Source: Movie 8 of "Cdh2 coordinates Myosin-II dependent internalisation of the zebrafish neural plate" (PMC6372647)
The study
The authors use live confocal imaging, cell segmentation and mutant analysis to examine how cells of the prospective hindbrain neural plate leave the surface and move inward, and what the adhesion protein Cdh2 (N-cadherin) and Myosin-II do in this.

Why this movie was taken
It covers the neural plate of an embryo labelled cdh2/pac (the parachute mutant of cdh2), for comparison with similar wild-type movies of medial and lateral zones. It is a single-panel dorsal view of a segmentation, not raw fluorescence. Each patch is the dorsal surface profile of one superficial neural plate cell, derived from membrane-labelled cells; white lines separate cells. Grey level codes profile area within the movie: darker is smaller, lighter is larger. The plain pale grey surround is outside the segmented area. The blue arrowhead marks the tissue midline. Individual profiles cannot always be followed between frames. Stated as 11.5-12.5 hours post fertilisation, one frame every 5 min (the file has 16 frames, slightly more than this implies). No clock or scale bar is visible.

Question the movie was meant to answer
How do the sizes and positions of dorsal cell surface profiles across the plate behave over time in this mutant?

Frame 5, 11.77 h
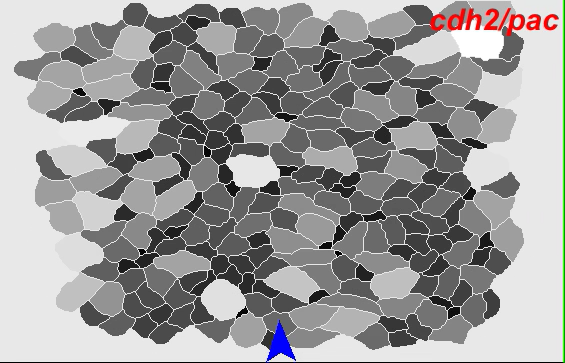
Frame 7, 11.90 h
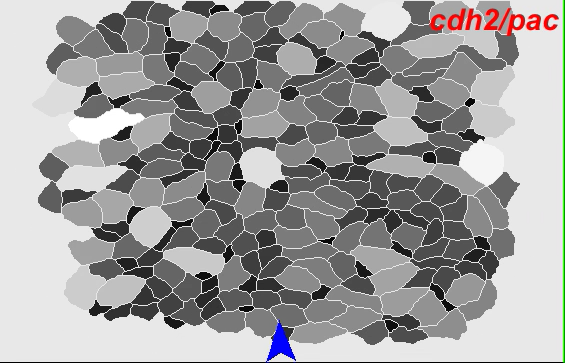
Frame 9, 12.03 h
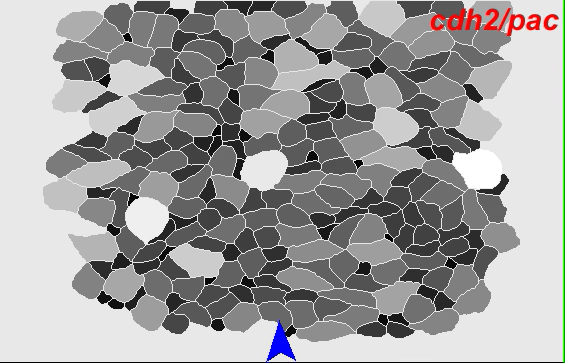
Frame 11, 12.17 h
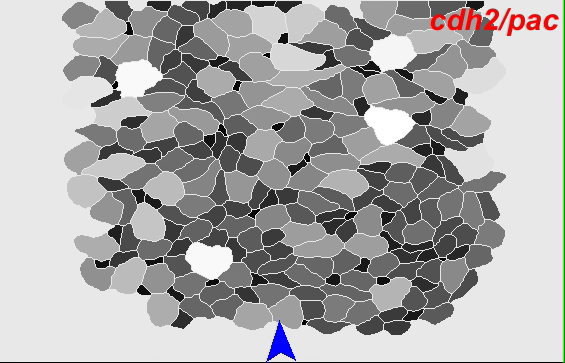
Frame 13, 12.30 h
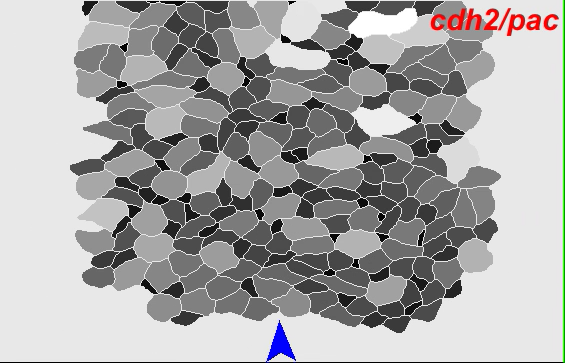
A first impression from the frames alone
Tiny surfaces beside round cells re-expand when the round cell shrinks. Seen (frames and earlier measurements): a sliver beside the near-midline round cell and a crescent beside the lateral one both more than double in area as the round cells retract. Inference: a share of small profiles may be passively squeezed, not actively constricting. Counting small profiles as cells about to leave would then overestimate active constriction, especially in a mutant with weak coupling. Deformation is well supported, but its effect on the tissue-level counts is unknown.

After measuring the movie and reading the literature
Small surfaces re-expand, seldom because of round neighbours
In a zebrafish cdh2-mutant neural plate, two small cell surfaces beside large round cells did more than double as the round cells shrank, but across this movie small cells touching round cells are no commoner than chance and vanish about as often as other small cells, so a passive squeeze is not shown to matter for the tissue-level counts.

The neural plate surface is a mosaic, so a cell that swells takes room from its neighbours. The first reader saw a sliver and a crescent beside two round cells grow as those drew back, and suggested that some small surfaces are squeezed, not constricting.

The decisive test, Myosin-II in small cells beside and away from round cells, cannot be run with these movies. The other test named by the reader can, and goes against the strong claim: small profiles touching round cells are lost about as often as others, 0.18 against 0.20.

The two examples are real, 2 of 2. The sliver goes from 136 to 395 px and the crescent from 235 to 593 px between frames 9 and 11, while the round cells fall from 1456 to 779 and from 1524 to 1136 before the second is lost to the segmentation; fill areas and the eye agree. They were selected, though. The sliver drops back to 167 px in frame 12 when its neighbour regrows only to 907, and another small neighbour shrinks from 310 to 129. Grey is rescaled in each frame and should not be compared.

Across the mutant movie, small profiles touching round cells number 105 of 843, within the chance range of 76-107. Their median growth when the round cell shrinks is like that of others, and leaving them out does not change the spread of small profiles. Of 81 doublings among 468 two-frame observations, 7, from 6 cells, touch a shrinking round cell.

A weak effect may remain. Doublings rise from 13% with no large neighbour to 19, 23 and 25% beside large non-round, round and shrinking round cells; wild-type medial cells give 6, 12, 18 and 24%. When observations are clustered by cell, the mutant alone shows no significant excess; both movies together do for some thresholds and not others, uncorrected. The effect is not peculiar to the mutant or clearly to roundness, and small effects could be missed.

Most re-expansion is therefore likely fluctuation and noise of tiny profiles, perhaps with depth changes, since the profiles are tangential slices, and poor retention of contraction without Cdh2. Small profiles drift up in the mutant and down in wild type, one embryo each, in line with a later paper on this tissue.

The source text and Figs 2, 5 and 7 and the supplement text do not treat squeezing. The paper uses mean areas and transverse views, so its conclusion is not threatened. That the round cells are mitotic is inference.

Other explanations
1. Passive squeeze by round cells as the reader meant it. For: the two cases, the rising shares, and 96 px gained by neighbours of the 279 px lost by 14 shrinking interior round cells. Against: the loss, enrichment, median growth and clustered mutant tests above. About 45% for a few cells.
2. Any shared border with a large cell (tiling or segmentation error at that border), not roundness. For: large non-round neighbours give 0.19, and round against large non-round is only p 0.21 for >2x and 0.03 for >2.3x in two frames. Against: that 0.03. About 50% as the reason for any excess.
3. Contraction that does not stick in cdh2 mutants. For: profiles <200 px have median growth x1.29 in two frames in the mutant and x0.76 in wild-type medial cells, one embryo each; a later paper finds fewer shrinking and more expanding cells in mutants. Against: its oscillations have a 2-3 min period and 5-10% amplitude, too small for a doubling and too fast for 5 min sampling. About 40% as a contributor to net re-expansion.
4. Depth change: profiles are tangential slices 5-7 um below the enveloping layer. Untestable without the stack. About 35% as a contributor.
5. Tracking swaps. The size-matched excess remained with better links only, so unlikely alone; about 15%.

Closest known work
PMC12509490 (opened in passages), the nearest: same tissue, wild type and cdh2 mutants, superficial areas over time. Same: reversible area changes, fewer shrinking cells in mutants (64% to 45%) and more oscillating cells that expand (10% to 19%). Differs: in the passages read, small cells are not sorted by contact with a round cell. What is left as new is only that sorting, with a mostly negative answer.
PMC5460904 (opened in passages): model of mitotic rounding with apical expansion in fly wing epithelium; no neighbour recovery in the passages read.
PMC10570144 (opened in passages): mitotic apical dilation or constriction depends on tissue geometry in neuroepithelia, so rounding with a large surface cannot be assumed to be mitosis here.
PMC7539203 and PMC4696517 (abstract openings only): mitotic rounding deforms surrounding tissue or pillars.
PMC4445457 (abstract opening only): unratcheted contraction pulses in the fly furrow.

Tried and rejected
Fixed-threshold segmentation failed in frames 1-4; replaced by flat-region watershed. Measurements against the squeeze reading: equal loss; no enrichment in the mutant (105, null 76-107) and none in wild-type medial (0.255 of small against 0.269 of all interior non-round cells); equal median growth in the main definition; growth against round-cell change, Spearman -0.05 (one frame) and -0.17 (two frames, p 0.19); clustered mutant intervals all include zero; looking back two frames, small profiles beside round cells had not been more often twice as large (21/66 = 0.32 against 0.24 beside large non-round and 0.30 with none); over three frames doublings also exceed chance where the round cell was not tracked as shrinking (9 against 4.5, p 0.014, 20 observations, some with the round cell lost).
Measurements for it: 15 rebounds >2.3x against 7.5 expected, p 0.003, size-matched but treating observations as independent, while >2x gives 16 against 11.5, p 0.08, and one frame p 0.13-0.22; one of the tested growth contrasts excludes zero in the mutant (large 2.2x, small 0.65x, one frame: 0.11-0.62); in wild type, looking back three frames, 38/46 had been twice as large, p 0.008; clustered wild-type three-frame excess 0.26 (0.037-0.525).
Power: with 29 cells beside shrinking round cells a doubling in half of them is found with power 0.76, in a quarter with 0.27, so a small effect can be missed. Loss means no link, so it mixes real disappearance with tracking failure.

